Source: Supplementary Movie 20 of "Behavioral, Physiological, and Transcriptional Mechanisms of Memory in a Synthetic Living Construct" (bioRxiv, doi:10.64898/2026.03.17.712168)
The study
The authors make basal Xenobots, self-assembled, cilia-driven motile bodies grown from ectodermal explants (animal caps) of Xenopus laevis embryos, with no nerve or muscle cells. They expose them briefly to chemical stimuli and examine movement, fluid flow, gene expression and calcium.

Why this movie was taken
To record calcium in a representative day-7 Xenobot around an ATP exposure (250 µM, 15 min). All cells come from embryos injected with GCaMP6s mRNA (green, brighter when calcium rises). Four confocal recordings (25X objective) play side by side: i, before; ii, during ATP; iii, 3 hours after; iv, 24 hours after. ATP was removed with five washes after ii, and the Xenobot was kept at 14 °C between recordings. It sat unembedded in an agarose chamber. Images were taken about every 10 s; each panel has its own clock, running to nearly 16 min, and panels may restart at slightly different moments. Scale bars 100 µm. The caption calls ii embryo extract, but the on-screen label says ATP.

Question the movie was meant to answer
Does calcium activity across the Xenobot's cells differ between the four recordings, and if so, how?

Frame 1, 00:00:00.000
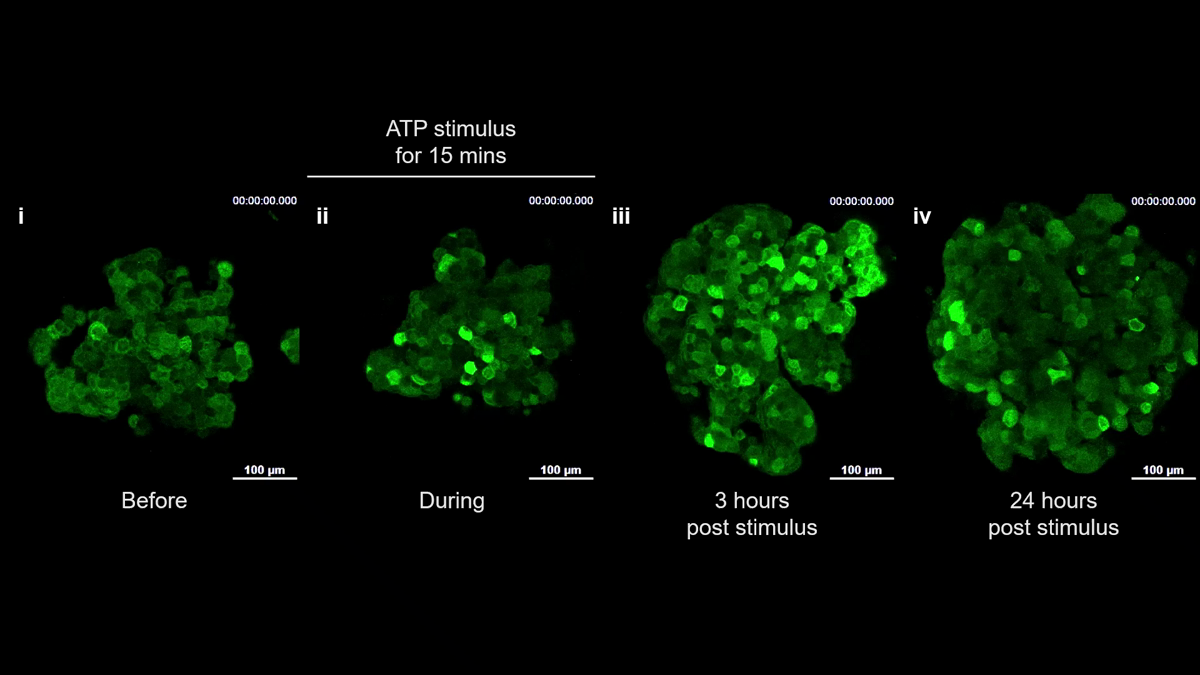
A Xenobot is a self-assembled body of embryonic frog ectoderm, with no nerve or muscle. In *Xenopus* embryos this tissue makes an epidermis of multiciliated cells, which drive fluid flow, alongside mucus-secreting cells and ionocytes; GCaMP6s alone does not tell these apart here. Resting cells keep cytosolic calcium low by pumping it into the ER and out across the plasma membrane. In other epithelia, extracellular ATP, a common signal of damage or mechanical stress, opens P2X channels and activates P2Y receptors that release ER calcium through IP3; gap junctions or further ATP release can recruit neighbours. The experiment asks whether a brief ATP exposure changes calcium activity, and whether any change outlasts the washout.

At the start of each recording, calcium already differs from cell to cell. Before ATP, most cells share a modest GCaMP signal with few standouts. During ATP, scattered single cells are very bright among dim neighbours, so there is no uniform, body-wide rise at this instant. At 3 hours many more cells are bright all over the body, most densely in one lobe, which holds about a third of the brightest area; at 24 hours bright cells are scattered over a dimmer body. One frame cannot separate transients from sustained calcium, and unequal reporter inheritance or a different optical section could contribute.

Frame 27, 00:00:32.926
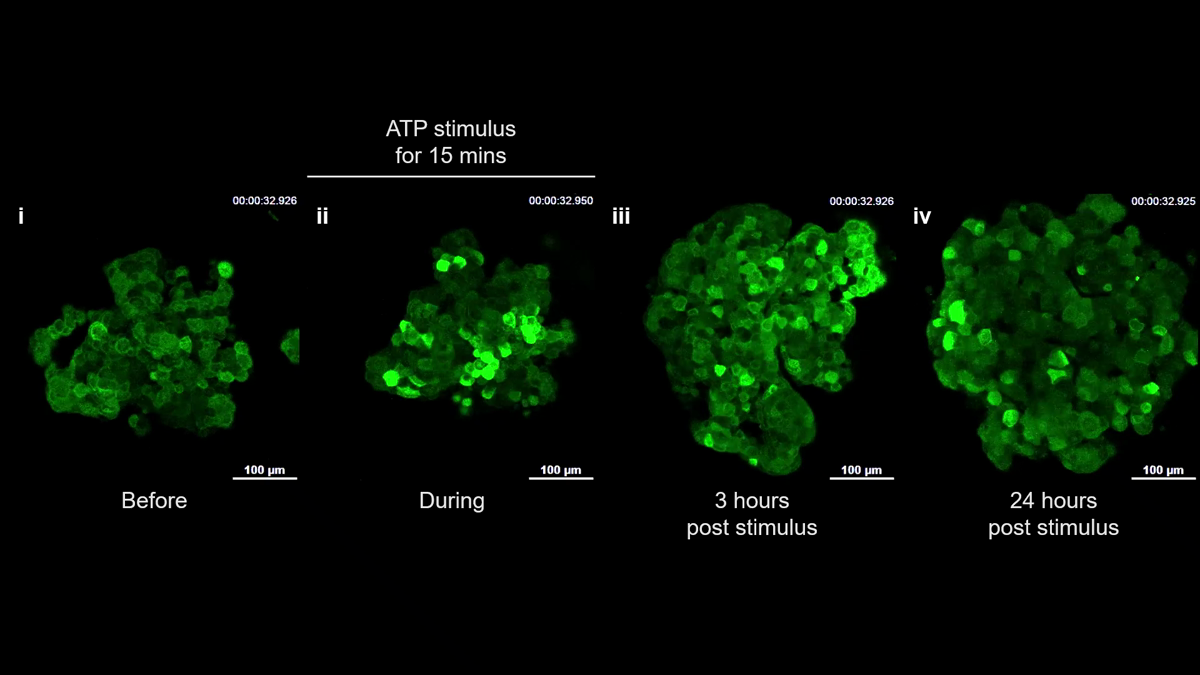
Under ATP, cells are now raising calcium in local groups, not all at once. Within about 11 s a few cells on one flank light up beside one that was already bright, and so does a single cell in the upper lobe. By 33 s that flank patch is brighter, a second cluster has formed low in the body's centre, and the upper-lobe cell has become a pair. Much of the tissue stays dim, and one initially bright central cell has faded, so responses are not all sustained. Such patches could arise from IP3 passing through gap junctions or from ATP released by responders, but uneven receptor expression or ATP access would look similar; frames 10 s apart cannot show a travelling wave.

Before ATP, the same body stays nearly steady, making this burst of recruitment stand out. At 3 hours several cells dim while the bright lobe persists, and at 24 hours isolated cells flare and fade, so the washed Xenobot has ongoing transients alongside steadily bright cells.

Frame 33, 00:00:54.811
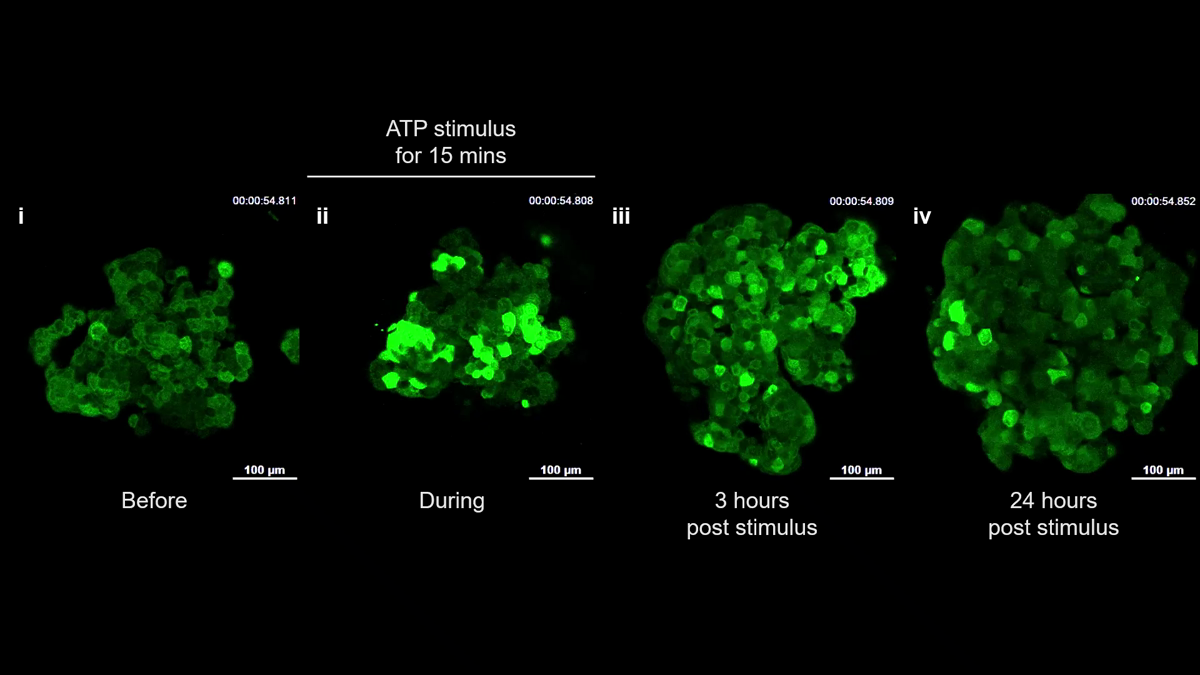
Under ATP, the calcium response is now spreading by recruiting cells next to those already active. On one flank, the few bright cells fill in as a small group by 44 s. By 55 s they belong to a patch roughly 70 µm across, its cells too bright to separate. The opposite-flank cluster also enlarges and a neighbour joins the upper-lobe pair, while some cells at the lower edge of the central cluster dim.

That pattern suggests local amplification through shared IP3 or released ATP, on top of direct P2 receptor activation. A blurred spot glows just off the body, close to where the baseline recording shows a bright cell capping a short strand of tissue. It is probably that attached cell, mostly outside the focal plane here, so it says nothing for a diffusible signal. Much of the tissue remains dim, so cells bathed in the same ATP differ in sensitivity, access or reporter level.

Before ATP, the body stays nearly steady. At 3 and 24 hours individual cells rise and fall without comparable patch growth.

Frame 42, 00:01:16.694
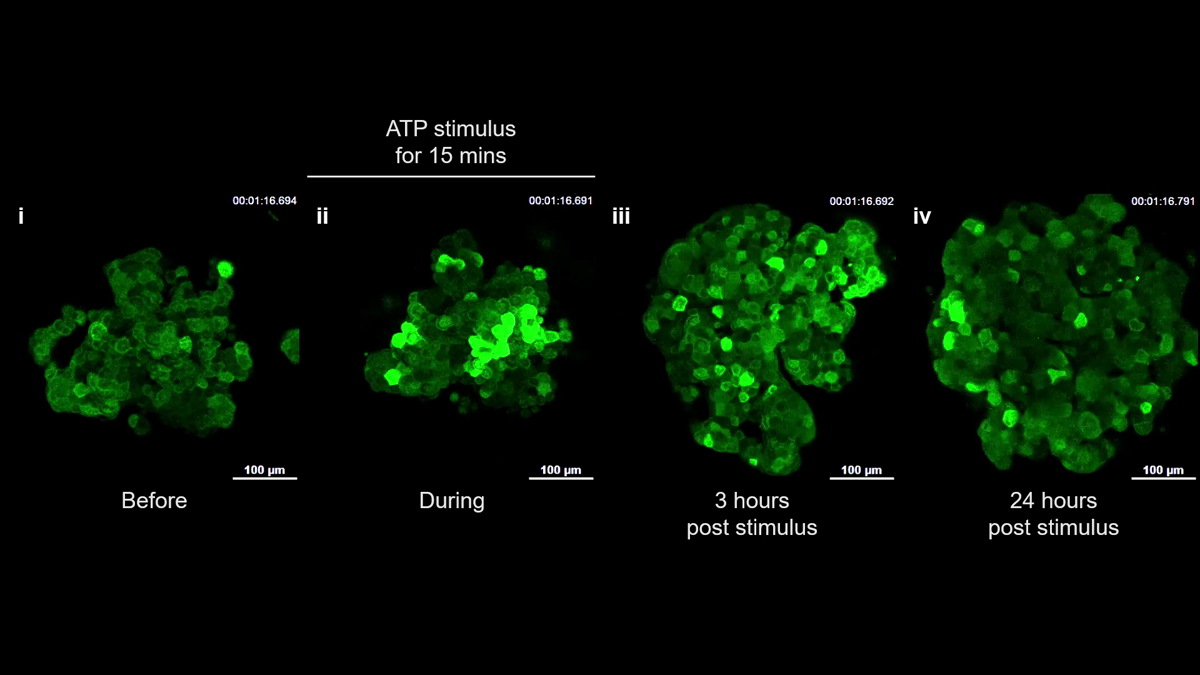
Under ATP, one part of the calcium response is ending while another builds, so different regions run on different timing. The large flank patch starts breaking up by 66 s, and by 77 s only a few of its cells stay bright. Over the same 22 s, cells between the central and opposite-flank clusters light up, nearly joining them. Because ATP is still present, the fading cells are probably pumping calcium back into the ER and out of the cell as their receptors or IP3-gated channels desensitize. One angular cell near the fading patch stays bright throughout, so recovery also varies from cell to cell.

The body has shifted slightly and other rounded cells have come into view, while the blurred strand-tip cell has nearly vanished, so changing focus may explain part of the loss.

Before ATP little changes; at 3 and 24 hours individual cells still brighten and dim.

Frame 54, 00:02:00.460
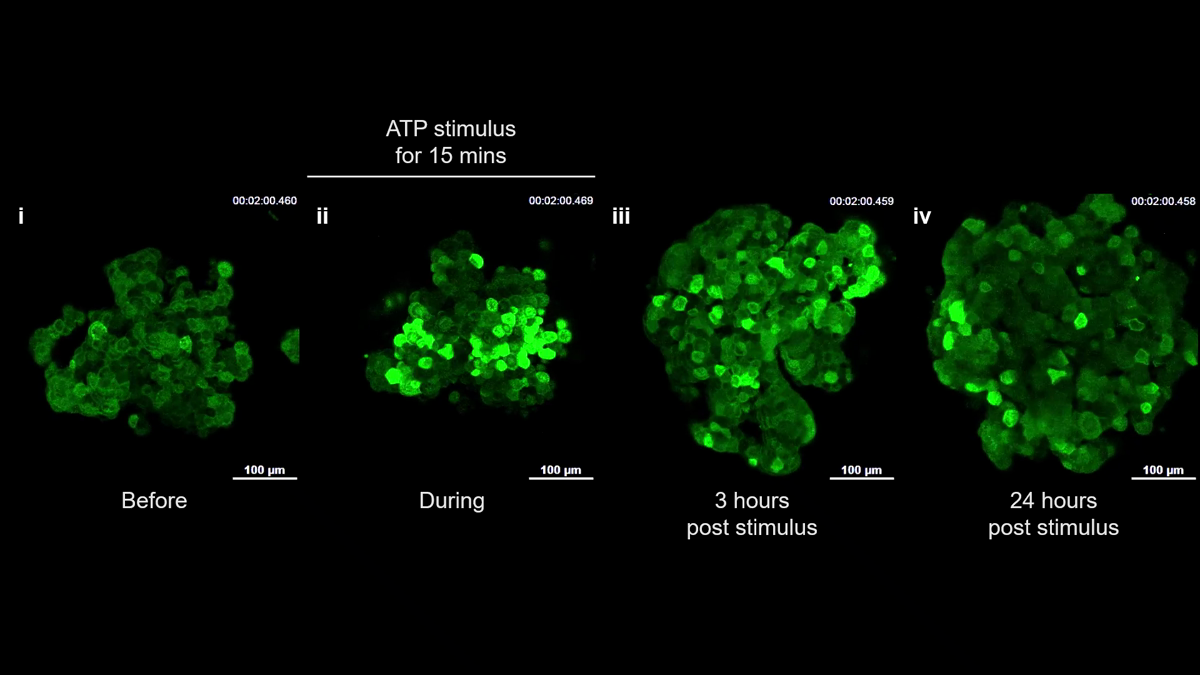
Under ATP, calcium activity keeps moving from cell to cell while some earlier responders recover. The flank patch that had been fading becomes active again and extends inward by 2:00, and neighbours beside the persistently bright angular cell also light up. This weakens my suggestion that desensitization was ending the response there, though newly recruited cells could explain the regrowth. On the opposite flank, part of the bright cluster dims as cells nearer its edge brighten. In the upper lobe the bright pair fades while a neighbour lights up and stays bright.

Two lower-edge cells are bright at 1:38 but dim 11 s later, whereas the angular cell never visibly recovers. Such differences probably reflect how quickly each cell's ER and membrane pumps clear calcium, against continuing entry or release.

Before ATP, one bright edge cell fades, so "nearly steady" missed an apparent spontaneous decline, unless it left focus. At 3 and 24 hours, changes remain mostly single-cell.

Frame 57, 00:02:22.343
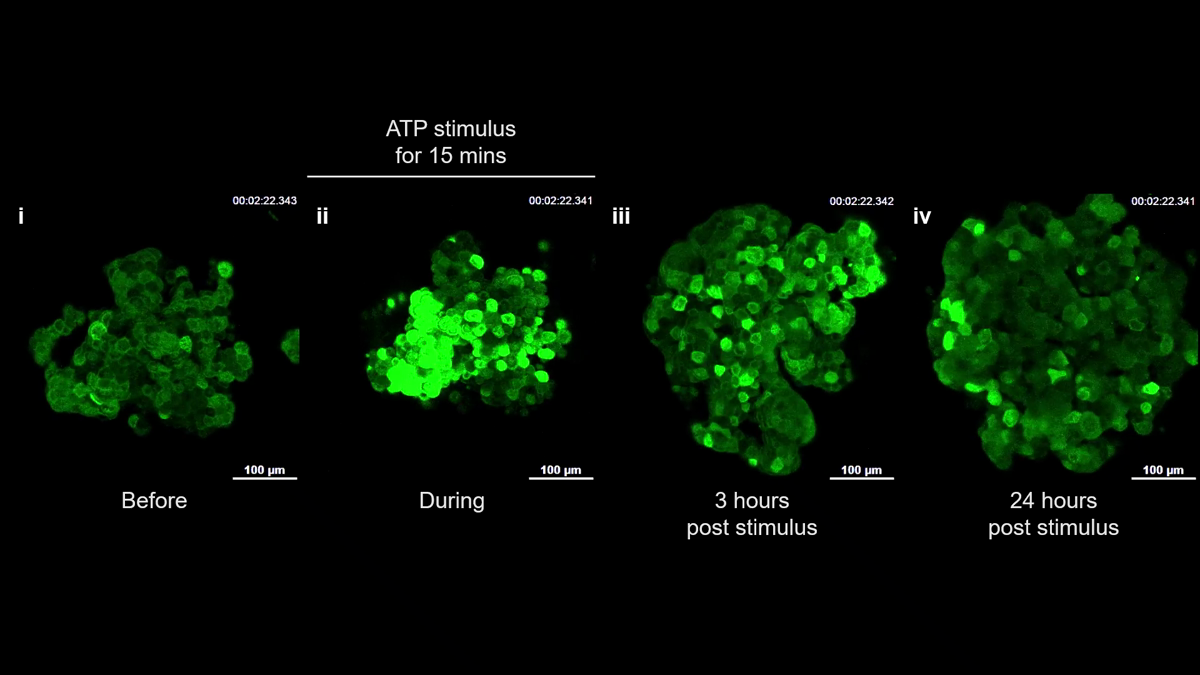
Under ATP, calcium has now risen across most of one flank in the largest recruitment so far. By 2:11 cells around the persistently bright angular cell have joined it in a tight group, and the patch above is spreading upward. By 2:22 the two have merged into a region about 170 µm long, too bright to separate individual cells, and cells toward the body's centre are lighting up too.

This order, outward from two foci, fits wave-like spread better than my earlier frames did. The edges advance by tens of micrometres per frame at most, so a few µm/s, somewhat slower than many intercellular calcium waves in other epithelia. Gap-junctional IP3 or ATP released by responders could carry it. Beside this flank a row of cells appears where the baseline shows an attached loop of tissue. The loop gave no signal at all a minute ago, less than a resting cell, so the focal plane is also shifting toward it.

The opposite-flank cluster meanwhile breaks into separate bright cells, so regions rise and recover out of phase despite shared ATP. Before ATP a central cell and then a crescent-shaped flank cell flare briefly, but nothing spreads this way; at 24 hours a central cell dims while an edge cell brightens, and changes at 3 hours stay cell by cell.

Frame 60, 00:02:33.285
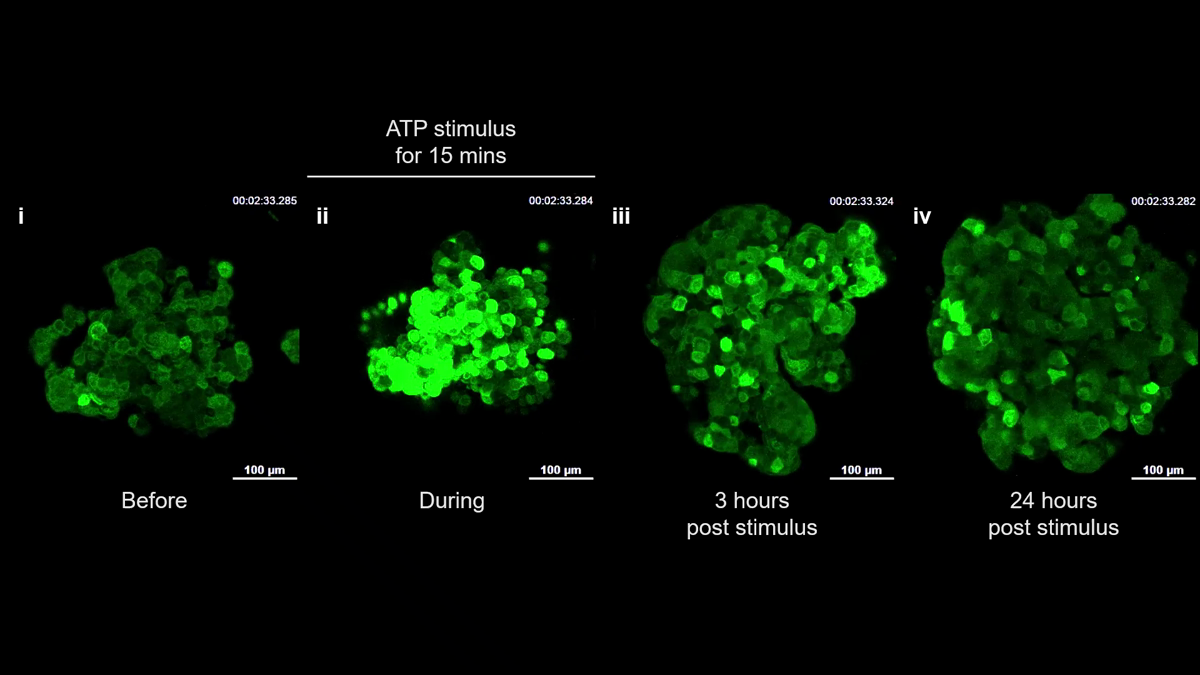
Under ATP, the calcium rise has left the flank and now runs across the body's centre. Over 11 s, cells inward of the upper flank patch light up until they nearly join the central bright cells, a group at the base of the upper lobe switches on, and the lower patch extends to the outer flank. Most newly active cells lie within 20 µm, about one cell, of those already active, and the farthest about 40 µm. If this is one front, it moves no faster than about 4 µm/s; cells already active ahead of it could make it look faster. Behind it, some cells between the two patches become distinct again, suggesting that calcium is starting to fall there.

The far lower region responds more weakly, with scattered cells brightening. The loop of tissue beside the flank is now clearly in view as a curved row, partly because focus has moved toward it, so its brightening is poor evidence for a diffusible signal.

Before ATP, a round flank cell flares while touching the crescent-shaped cell that lit up 11 s earlier. Even the baseline therefore holds an occasional neighbour pair, but this one goes no further. At 3 hours a small group brightens near the active lobe, while at 24 hours changes remain mostly single-cell.

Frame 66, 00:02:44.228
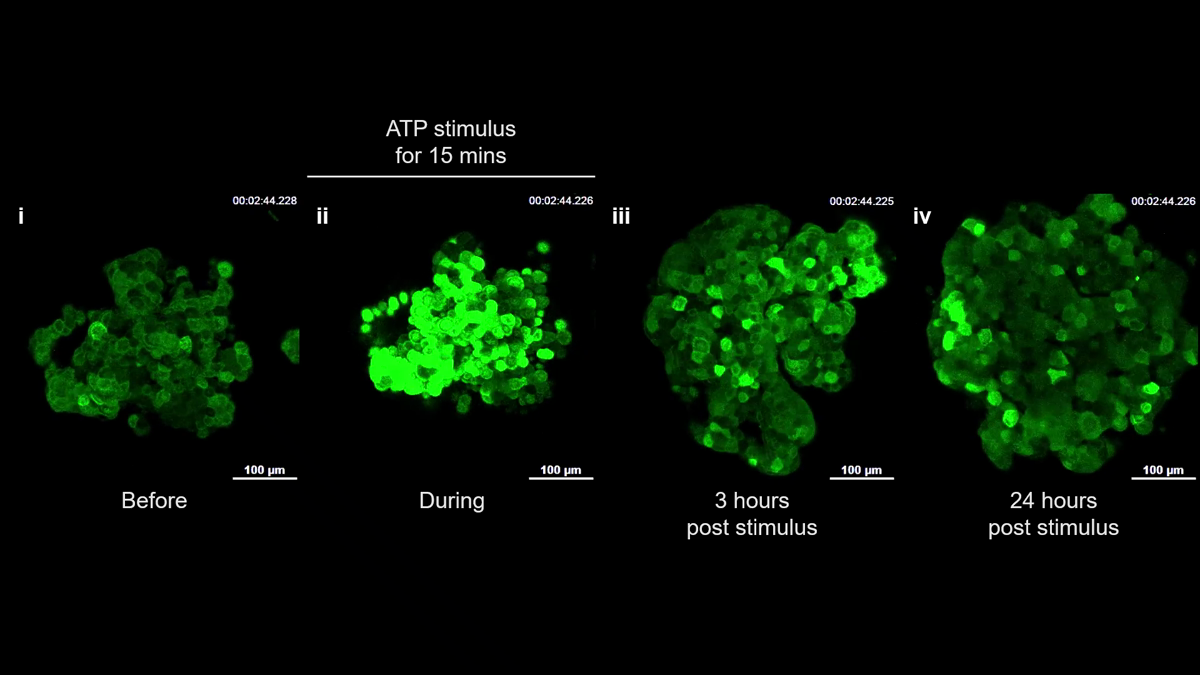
Under ATP, the calcium response is now climbing from the body's centre into the upper lobe while cells behind it start to recover. In 11 s, cells beside the active group at the lobe's base switch on, advancing about 20–35 µm; the tip stays mostly dim. The lower flank patch fills out to its edge, whereas cells in the upper flank patch, among the earlier recruits, become separately visible, probably because pumps are outpacing calcium release or entry there. The far lower region remains dim, so the response is still not body-wide.

The far end of the curved row brightens sharply and becomes crisp although the body hardly moves sideways. These cells are now brighter than their resting level in the baseline, so calcium probably has risen there. But they gave no signal at all when ATP began, so part of their appearance is a focal shift and its timing cannot be used to trace spread.

Before ATP, the touching pair of flank cells is fading but still visible, a rise of about 20 s that stays confined to them. At 3 hours several central cells dim while one near the active lobe brightens; at 24 hours little changes.

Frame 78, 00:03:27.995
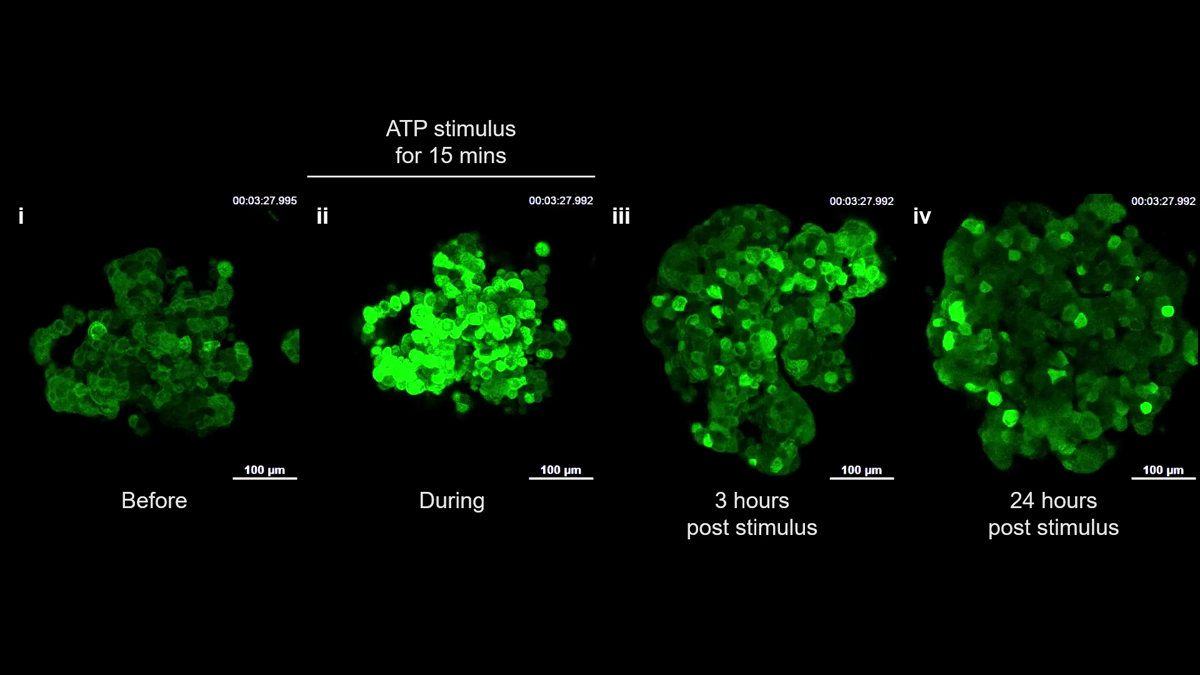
Under ATP, calcium in the Xenobot reaches its widest spread so far and then starts to fall. By 3:06 the inner cells linking the two flank patches have brightened and cells along one side of the upper lobe have joined, so about 70% of the tissue in view is active, against under 10% at the start. The recovery I described in the upper flank patch was therefore partial, with renewed calcium release or entry beside it. The strand-tip cell also saturates, though it has come into focus as well. From 3:17 to 3:28 much of the centre and upper flank dims into separate cells, and most of the lobe fades, though one cell at its side stays bright. The lower flank patch, filled later, is only beginning to break up.

Recruitment took about 10 s per step, whereas this decline extends over tens of seconds, as expected if pumps clear calcium slowly after a fast release. With ATP still present, receptor desensitization or ER depletion probably contributes, though GCaMP6s itself decays slowly. The curved row stays bright, so its rise was not a one-frame flicker.

Before ATP little changes. At 3 hours a few cells brighten or dim; at 24 hours one upper cell flares and fades within tens of seconds, and an edge cell later brightens.

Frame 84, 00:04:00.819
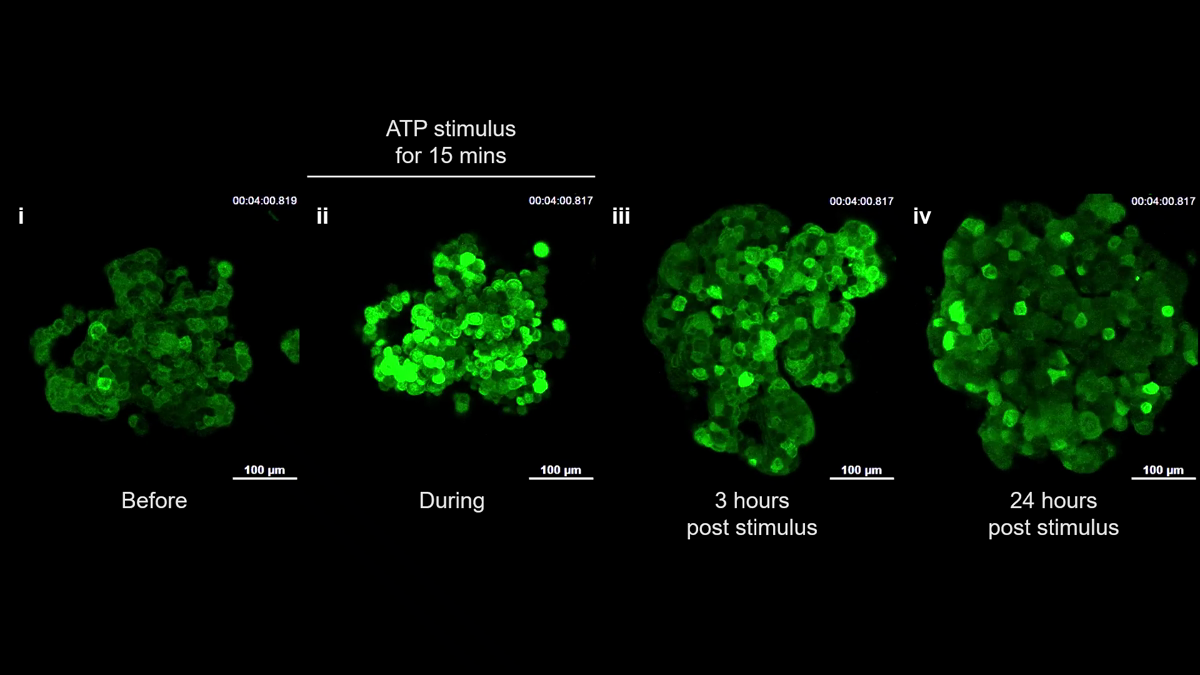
Under ATP, the broad calcium rise is now breaking down into many separate single-cell responses. From 3:28 to 4:01, the centre and upper flank patch fade until individual cells and their dim interiors can be resolved. The lower flank patch opens up from its inner side, while its outer cells stay near saturation. Recovery taking more than half a minute fits slow clearance by pumps, perhaps against continued ATP-driven entry or release.

The tissue is not simply shutting down. A cell at the far lower edge becomes very bright by 3:50 and an adjacent one joins by 4:01. In the upper lobe one cell switches on late as another dims, so some cells can still respond minutes into the exposure. The rounded strand-tip cell, already one of the brightest and most variable cells before ATP, stays saturated; because the baseline shows it attached to the body, it does not separate direct ATP action from relay. The curved row begins to dim.

Before ATP, one lower-central cell flares briefly and another, not adjacent, rises as it fades. At 3 and 24 hours, scattered cells still rise and fall individually.

